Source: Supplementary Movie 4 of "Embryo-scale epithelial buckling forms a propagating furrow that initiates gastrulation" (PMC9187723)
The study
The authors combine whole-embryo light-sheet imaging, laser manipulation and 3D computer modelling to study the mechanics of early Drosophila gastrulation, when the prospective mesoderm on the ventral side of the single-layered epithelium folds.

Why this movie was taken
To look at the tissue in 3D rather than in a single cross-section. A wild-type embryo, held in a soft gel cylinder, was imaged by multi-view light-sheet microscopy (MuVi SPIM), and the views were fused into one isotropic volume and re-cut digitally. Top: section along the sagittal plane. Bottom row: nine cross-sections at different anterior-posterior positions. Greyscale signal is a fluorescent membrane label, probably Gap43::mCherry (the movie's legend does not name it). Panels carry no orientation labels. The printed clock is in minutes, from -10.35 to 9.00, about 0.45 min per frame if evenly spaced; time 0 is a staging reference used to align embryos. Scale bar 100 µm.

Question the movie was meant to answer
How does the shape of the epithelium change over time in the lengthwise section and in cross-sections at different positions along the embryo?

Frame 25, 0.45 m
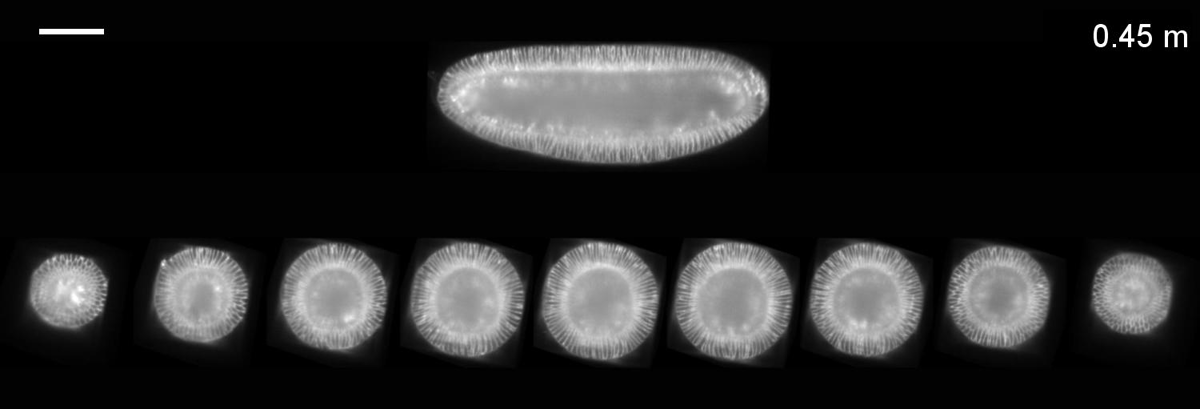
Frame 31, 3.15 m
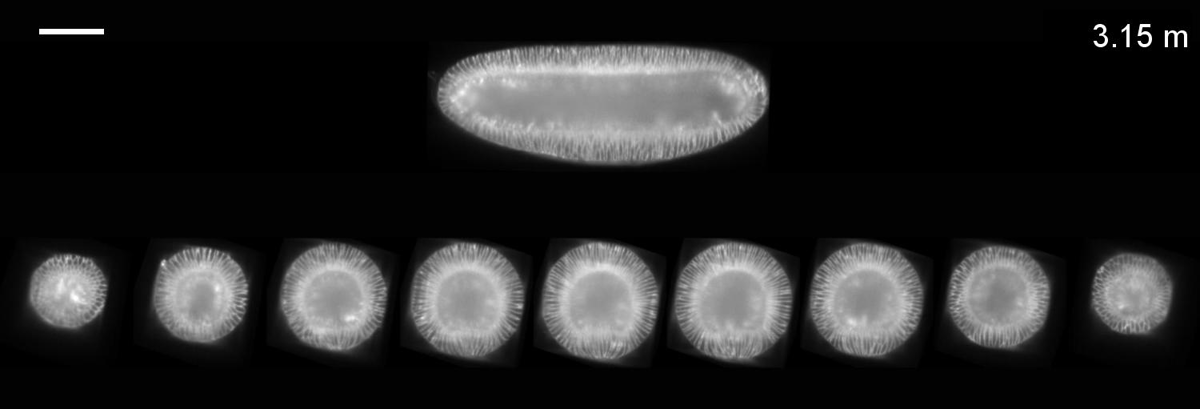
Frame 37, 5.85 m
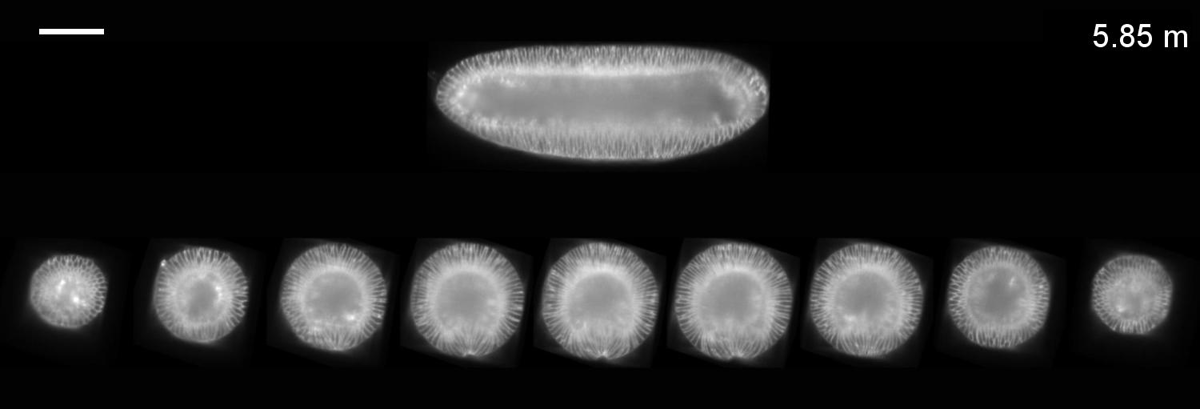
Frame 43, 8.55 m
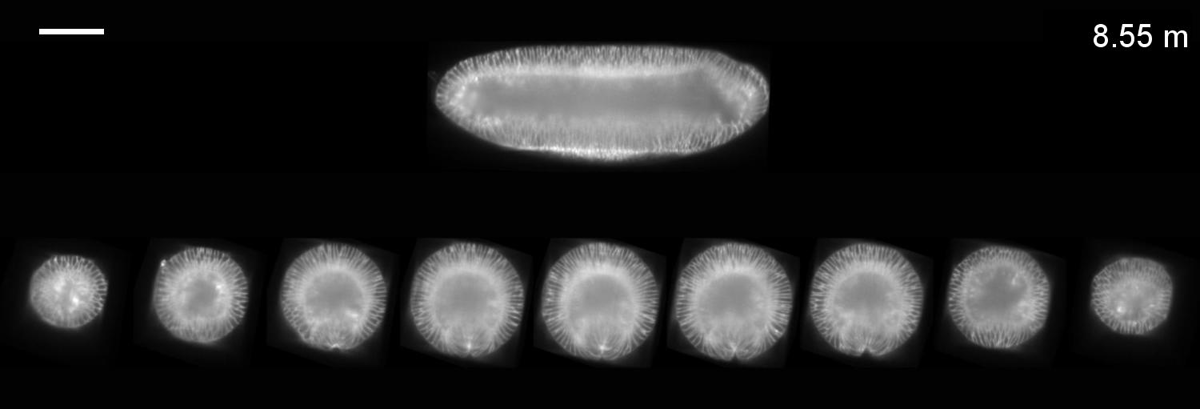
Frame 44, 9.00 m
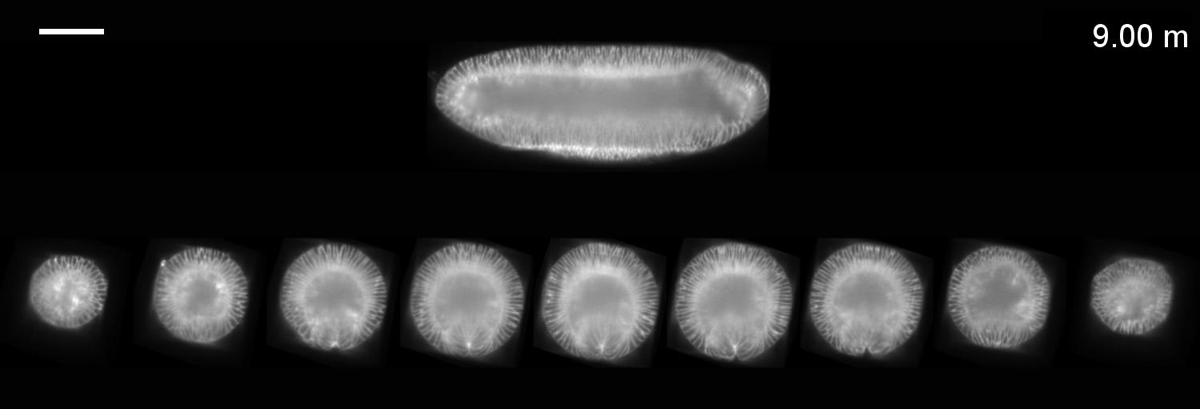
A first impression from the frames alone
The furrow notch spreads from mid-trunk toward both ends, reaching the presumed posterior side first. Seen: small notches appear in the three central sections by 5.40-5.85 min, in the next section toward the presumed posterior by about 7.65-8.10 min, and in its counterpart toward the other end by about 8.55 min. The end sections stay round. Inference: this could be a mechanical spread of folding from the most convex region, a graded timing of apical myosin, or one deformation crossing the detection threshold at different times. The posterior lead could simply reflect the off-centre ventral bulge.

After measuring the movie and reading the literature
Belly furrow spreads from middle toward both ends
In this one fly embryo the belly fold starts mid-trunk and appears later toward the two ends, earlier on the tail side than on the head side; the spread is the source paper's own headline result, and its figures also plot the tail-side lead.

What cannot be tested comes first. This movie has no myosin channel and shows one wild-type embryo, so it cannot establish why the fold spreads. The only independent movie with comparable sections, the acellular slam- embryo, shows a central fold but no scorable spread (0 of 1).

What is seen is secure. At the start of gastrulation the belly tissue folds inward. I measured the midline notch in each cross-section. The three central sections pass 1.5 µm at 4.95-5.85 min, the next section toward the tail at 7.65 and its head-side partner at 8.55. A second measure agrees. The tail-side section is flat while the centre is 3.9 µm deep, then deepens past it, so this is a real delay. Movie 5 is the same embryo for longer; the next pair folds by about 10.8 (tail side) and 12.6 min (head side), read by eye. In all, the tail side leads in 3 of 3 pairs. The order among the three central sections depends on the threshold.

The likely cause is embryo shape. The more a section protrudes at the belly before folding, the earlier it folds: ranks agree fully in 4 of 5 scorings. An exact version, in which each section folds when the straightening midline reaches its height, fits only 2 of 5 sections; three are about 2 min late. Distance from the middle ranks onset nearly as well. The slam- embryo also has more apical signal on the tail side although it bulges slightly the other way. Shape is therefore the best account, at about 70%, not a demonstrated one.

The source paper reports the finding. It cites this movie for a furrow that propagates from the middle to both poles while myosin and apical constriction are uniform along the axis. Figure 4d shows this embryo with arrowheads on the same sections. Figure 4b and Supplementary Figure 3d plot six embryos; posterior curves start lower and rise earlier, with overlapping ranges. The tail-side lead is not universal in the figures: Figure 4c has at least one embryo with its fastest deepening at the centre, and the kymograph in Supplementary Figure 2d does not show a tail lead by eye. I found no discussion of the lead in the text I read.

The nearest known work is thus the source itself; earlier light-sheet work on the central trunk (PMC4846315, opened by keyword) gave no onset order in the passages returned. Nothing of substance is left as new. The observation is real, correctly timed and already published, and I score it low.

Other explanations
1. Graded myosin timing or strength along the axis, about 20% as a contributor, mainly to the tail-side lead. For: slam- apical signal gains 46-61 grey levels in section 7 at about 1.8-3.6 min versus -4 to -18 in section 3; strict height timing fails for 3 of 5 sections. Against: the paper's myosin kymograph (representative of n=5) shows no visible wave, and anterior, mid and posterior cell areas overlap early (n=3); late on, the middle is smallest and the posterior is not ahead of the anterior. Needed and missing: myosin and depth in the same wild-type embryo.

2. One deformation crossing a detection threshold at different times, about 3%. Tested and fails: section 7 is flat while the centre is 3.9 µm deep and then ends deeper.

3. Tilt, re-slicing or fusion artefact, about 4%. A pitched cut would change baseline heights. The end sections differ by only 7.5 µm over 400 µm, and six published embryos give the same order. The original volume was not available.

4. Posterior midgut movement pulling the tail side, about 3%. A dorsal hump appears at the right end late in the movie. It does not explain the start in the middle; not tested.

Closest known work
Nearest: PMC9187723 (opened; the source). Same embryo, same spread, same mechanism; the tail-side lead is plotted for n=6. Left as new: nothing of substance, only my height-versus-onset ranking in one embryo. 
PMC4846315 (opened by keyword; Rauzi 2015): same microscope and marker, central 180 µm only; lateral fixation stops furrow deepening locally while neighbouring regions furrow. No onset order along the axis in the passages returned. 
PMC7054018 (opened by keyword; review): tension is higher along the long axis; no onset order in those passages. 
PMC5440693 and PMC8896829 (not opened, abstracts only): shape orients furrow tension; bistability during folding.

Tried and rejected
Edge threshold 0.6 for hull depth: noise in most sections. Hull columns far from the midline in sections 1, 2, 8, 9: not furrows. Movie 5 midline kymographs: the drawn guide crosses the apex, so late onsets were read by eye. Strict chord-arrival rule: tested with the drawn guide and rejected as an exact rule, 2 of 5 sections fit. Slam- notch depth: coarse pixels (2.1 µm), usable only for the central section. Central depth falls after about 8.5 min as the notch closes over, so late central values are not true depths. Movies 1 and 2 not opened: legends describe laser ablation.

